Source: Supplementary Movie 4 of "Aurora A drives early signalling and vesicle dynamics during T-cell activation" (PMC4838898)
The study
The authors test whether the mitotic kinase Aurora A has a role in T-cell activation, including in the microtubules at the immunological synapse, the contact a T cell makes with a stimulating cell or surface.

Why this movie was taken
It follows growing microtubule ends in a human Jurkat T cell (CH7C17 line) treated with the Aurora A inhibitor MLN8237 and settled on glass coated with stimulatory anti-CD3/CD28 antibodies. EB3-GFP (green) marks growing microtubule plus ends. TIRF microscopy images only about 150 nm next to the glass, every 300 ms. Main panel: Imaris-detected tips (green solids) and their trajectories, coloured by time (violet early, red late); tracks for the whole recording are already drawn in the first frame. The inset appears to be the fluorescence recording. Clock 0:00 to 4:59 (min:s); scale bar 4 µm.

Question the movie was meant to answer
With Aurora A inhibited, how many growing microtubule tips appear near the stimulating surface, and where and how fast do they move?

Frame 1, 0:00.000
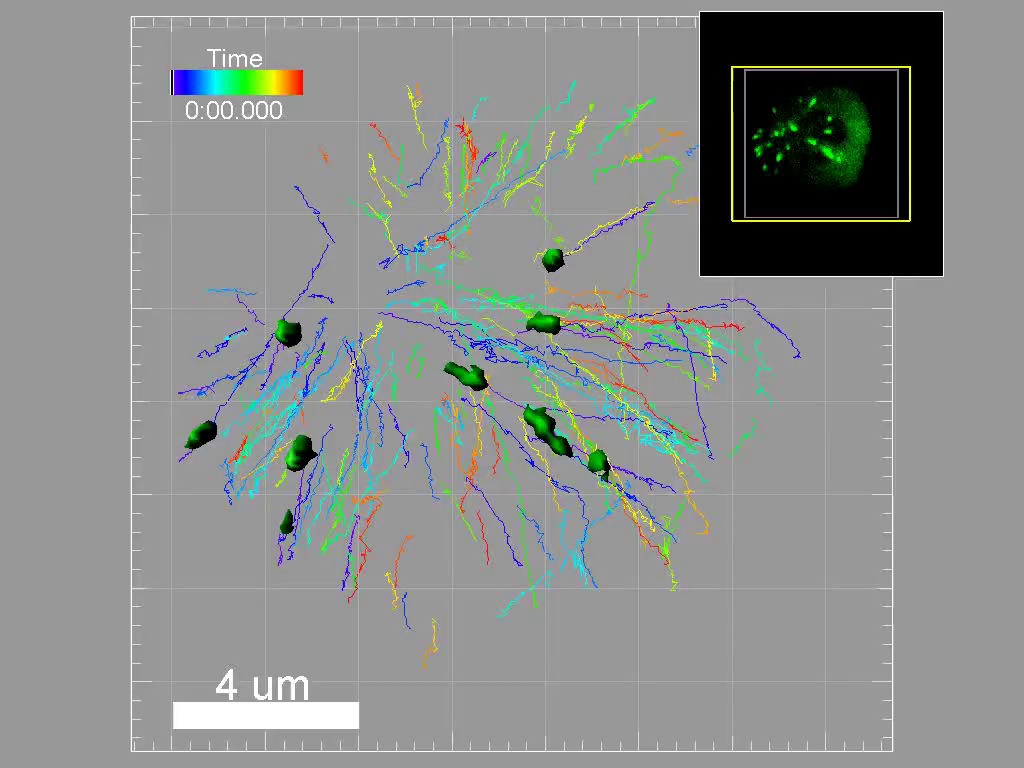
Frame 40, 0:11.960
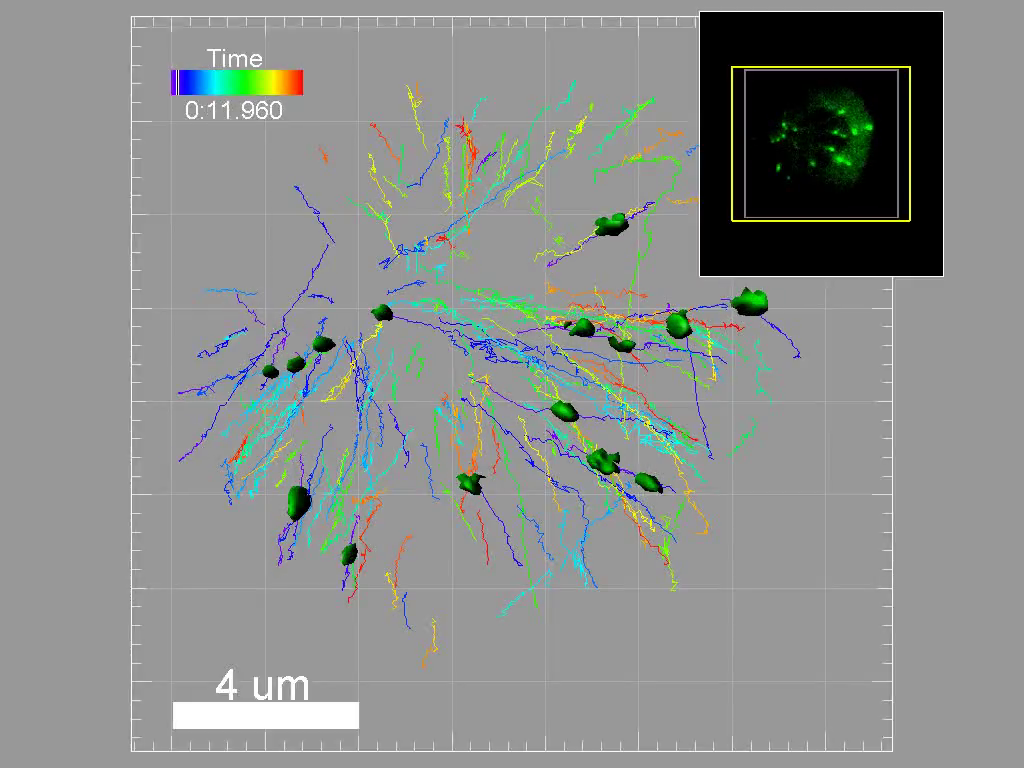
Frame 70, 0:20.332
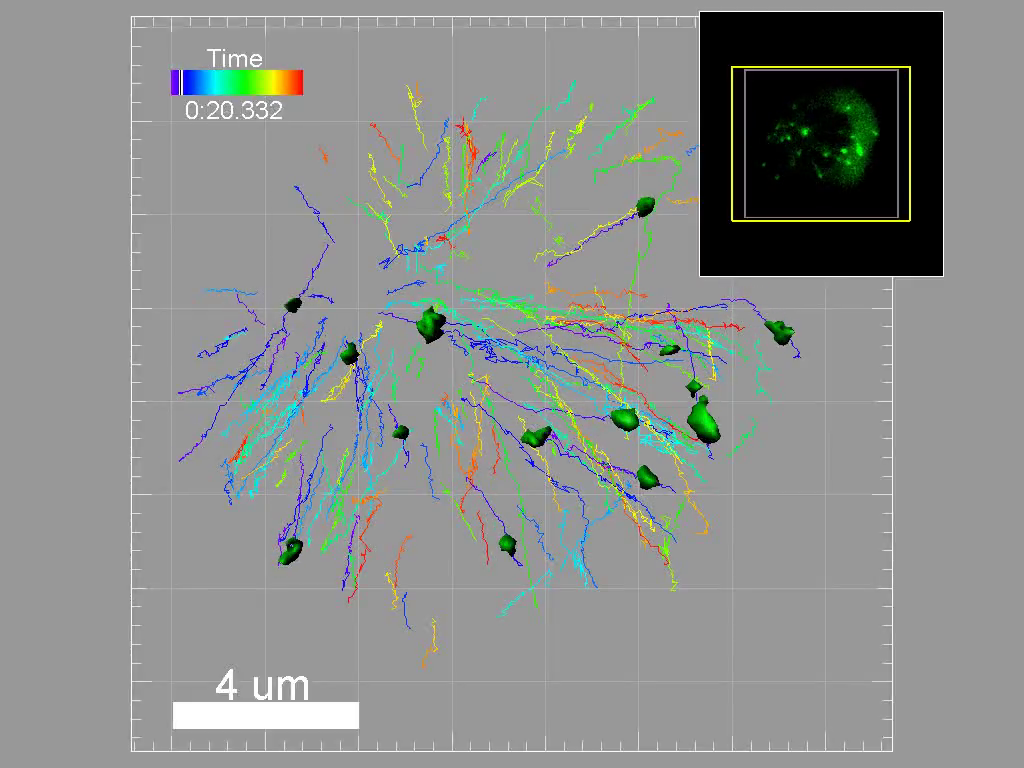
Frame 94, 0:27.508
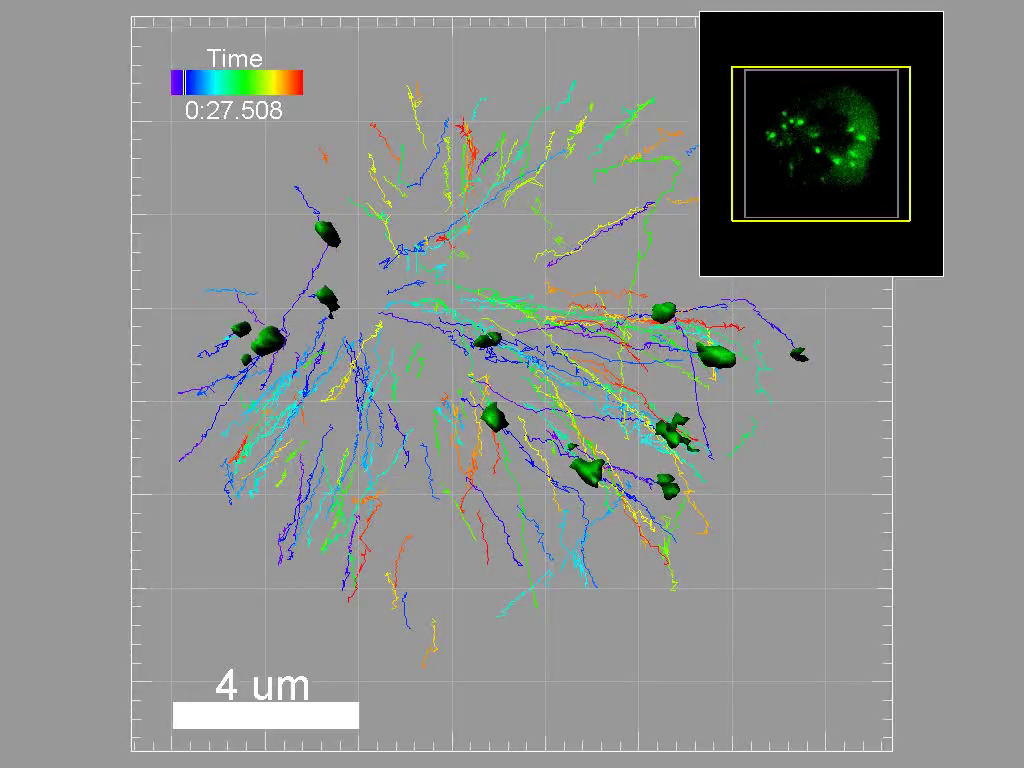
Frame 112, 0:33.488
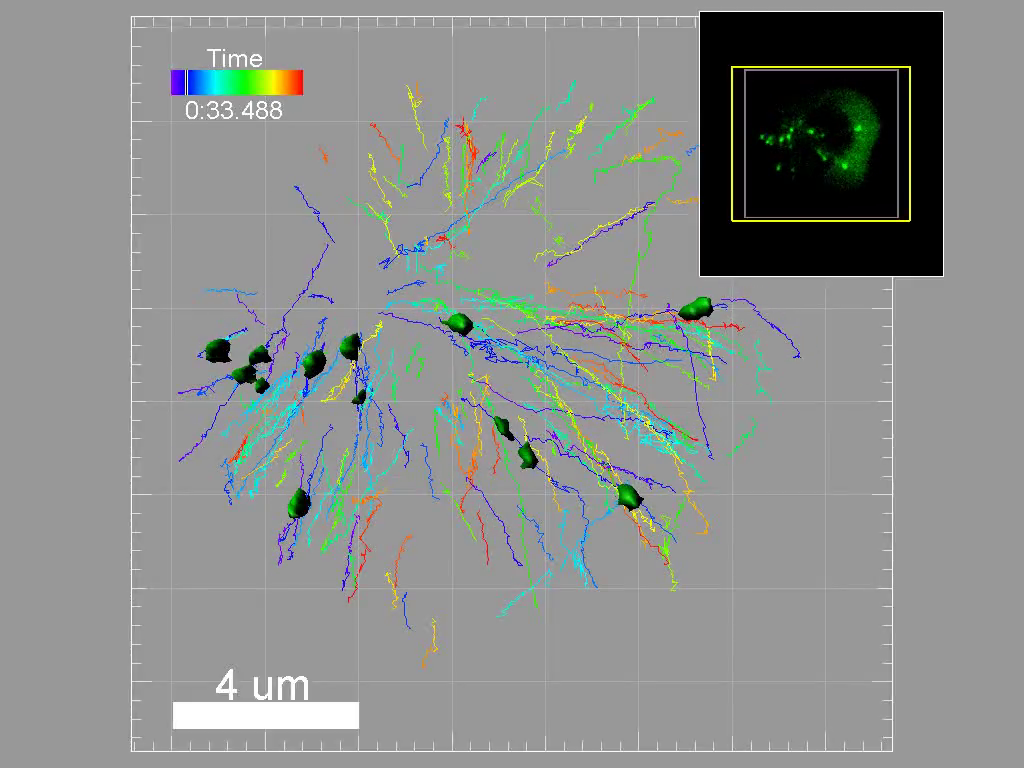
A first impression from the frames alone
The focus of the microtubule array migrates about 2-3 µm within a nearly fixed contact, and the half left behind empties. Seen: early tracks radiate from a point in the half away from the crescent. Paths from the last two minutes converge about 2-3 µm nearer the crescent (notes), while the crescent's outer edge hardly moves. Tips in the opposite half fall from about five to one or two after 2:20. Notes report less than about 0.8 µm of focus shift in the control partner. Established: the centrosome docks near the T-cell synapse under dynein pulling and can move laterally there. Inference: the organiser may be poorly anchored, because fewer or slower microtubules reach the cortex on one side and the pulling forces become unbalanced. That would make drift a mechanical consequence of sparse growth. A change in which microtubules enter the TIRF layer could imitate it.

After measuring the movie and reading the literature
Microtubule hub slides across contact; control too
In this one drug-treated T cell the point from which growing microtubules radiate slides about 3 µm across the contact in five minutes, but one of two control cells in the same paper shows an equally large and faster slide, so the movie gives no reason to blame the drug.

A T cell settling on a stimulating surface brings the organiser of its microtubules, the centrosome, down to the contact, and growing tips radiate from it. The first reader noticed that in an Aurora A-inhibited Jurkat cell the point of radiation seems to slide while the contact stays put.

In this one cell it does. I tracked the tips and fitted the point from which they diverge. It moves from x = 7.4 to 10.5 µm between the first and last minute, about 0.8 µm/min. Shuffling track times gives about 0.6 µm, against 2.7 observed. Tracks going right, tracks going elsewhere and tracks starting near the hub each show it. Averages of the fluorescence inset show a hub moving the same way, but its automatic peak jumps and is flat for about a minute while the track focus moves, so it confirms direction only. The diffuse crescent does not follow, though the left edge may retract for a time. The left part loses tips, from about five per frame to one and a half, while the right keeps most. Measured from the moving focus the side balance shows no trend, so the emptying is the array following its hub.

The proposed meaning is not supported. Large shifts occur in 1 of 2 Aurora A-blocked and 1 of 2 control TIRF cells. The control CD4+ T cell of Movie 5 moves 3.7 µm within two minutes with denser, faster tips; the Aurora A-deficient cell of Movie 6, with the sparsest tips, stays within chance; the control Jurkat cell of Movie 3 moves 0.6 µm. Tip speed is equal on both sides of the treated cell. The reader's refuting condition, a control that drifts as far, is met, though in another cell type. Against my reading, the two matched Jurkat comparisons, TIRF and confocal, both show more movement in the treated cell, one cell each.

In the treated cell the motion is towards the middle: distance from the tip footprint's centre falls from 3.5 to about 1 µm. Recording began three minutes after plating, and a central place in the contact is normal in Jurkat cells. But the moving control passes its centre, so centring is seen in 1 of 2 moving cells. Ordinary in-plane movement is the likely account. That the focus is the centrosome, and what moves it, are untested.

The paper prints this map, labelled MLN8237, in Fig. 3d, which largely settles the label doubt. It measures MTOC distance to the contact, without a difference, and the passages read do not mention lateral movement.

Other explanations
1. Drug-specific poor anchoring, sparse growth unbalancing the pull (about 10%). For: matched Jurkat control moves only 0.59 µm; the treated confocal hub moves more than its DMSO partner (one cell each, uncalibrated); net tip speed here is lower, 0.106 against 0.177 µm/s in Movie 3. Against: 1 of 2 controls moves 3.67 µm with denser, faster tips (0.239 µm/s); the Aurora A-deficient cell, sparsest at 7.7 solids per frame, stays within shuffle noise; tip speeds left and right are equal, 0.102 and 0.107 µm/s. The deciding test (many cells, centrosome marker, dynein block) cannot be run.
2. Change in which microtubules enter the TIRF layer, or tilt of the array, without hub movement (about 10%). For: the inset hub peak is partly flat. Against: subsets going both ways shift alike and the averaged hub moves.
3. Whole-cell or stage drift, or left-edge retraction, accounting for most of it (about 3%). Against: crescent and background do not follow the focus. Left-edge retraction in minutes 3-4 may add to the emptying.
4. Bleaching or detection threshold (about 2%). Against: the right half keeps most of its count.
5. Swapped treatment label: Fig. 3d labels this trajectory map MLN8237 and Movie 3's map DMSO, which largely removes this.

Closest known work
Nearest opened: PMC2586653 (passages). Jurkat cells on a stimulatory substrate: centrosome normally central in the contact, about 14% within 2 µm of its margin, 79% with 1 µM taxol. Same: position in the contact plane. Differs: fixed scoring about 40 min after contact, no Aurora A inhibition, no live in-plane track. What is left as new is only the live time course in two cells of this paper.
PMC7817182 (opened, passages): imbalance of pulling forces drives centrosome movement; over-long microtubules hinder it. Differs: translocation to the synapse, KIF21B loss, excess growth rather than sparse growth.
PMC4312978 (opened, passages): review; centrosome drawn to the synapse by microtubule sliding, ending at its centre.
PMC6261991 (title and abstract only): organiser repositioned to the centre of the contact, CLIP-170 and dynein.
PMC6608937 (abstract only): dynein recruitment.
A search on Aurora A and centrosome position in lymphocytes gave no match.

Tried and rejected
Time shuffling, linking settings, directional subsets and background registration failed to remove the shift. The inset hub peak was too noisy in the main movie to give an independent size or time course. Half-emptying as a separate event rejected: relative to the moving focus the side balance has no trend. Sparse growth as a needed cause rejected: 1 of 2 controls, dense and fast, moves as far. Centring as a general rule rejected: 1 of 2 moving cells only.

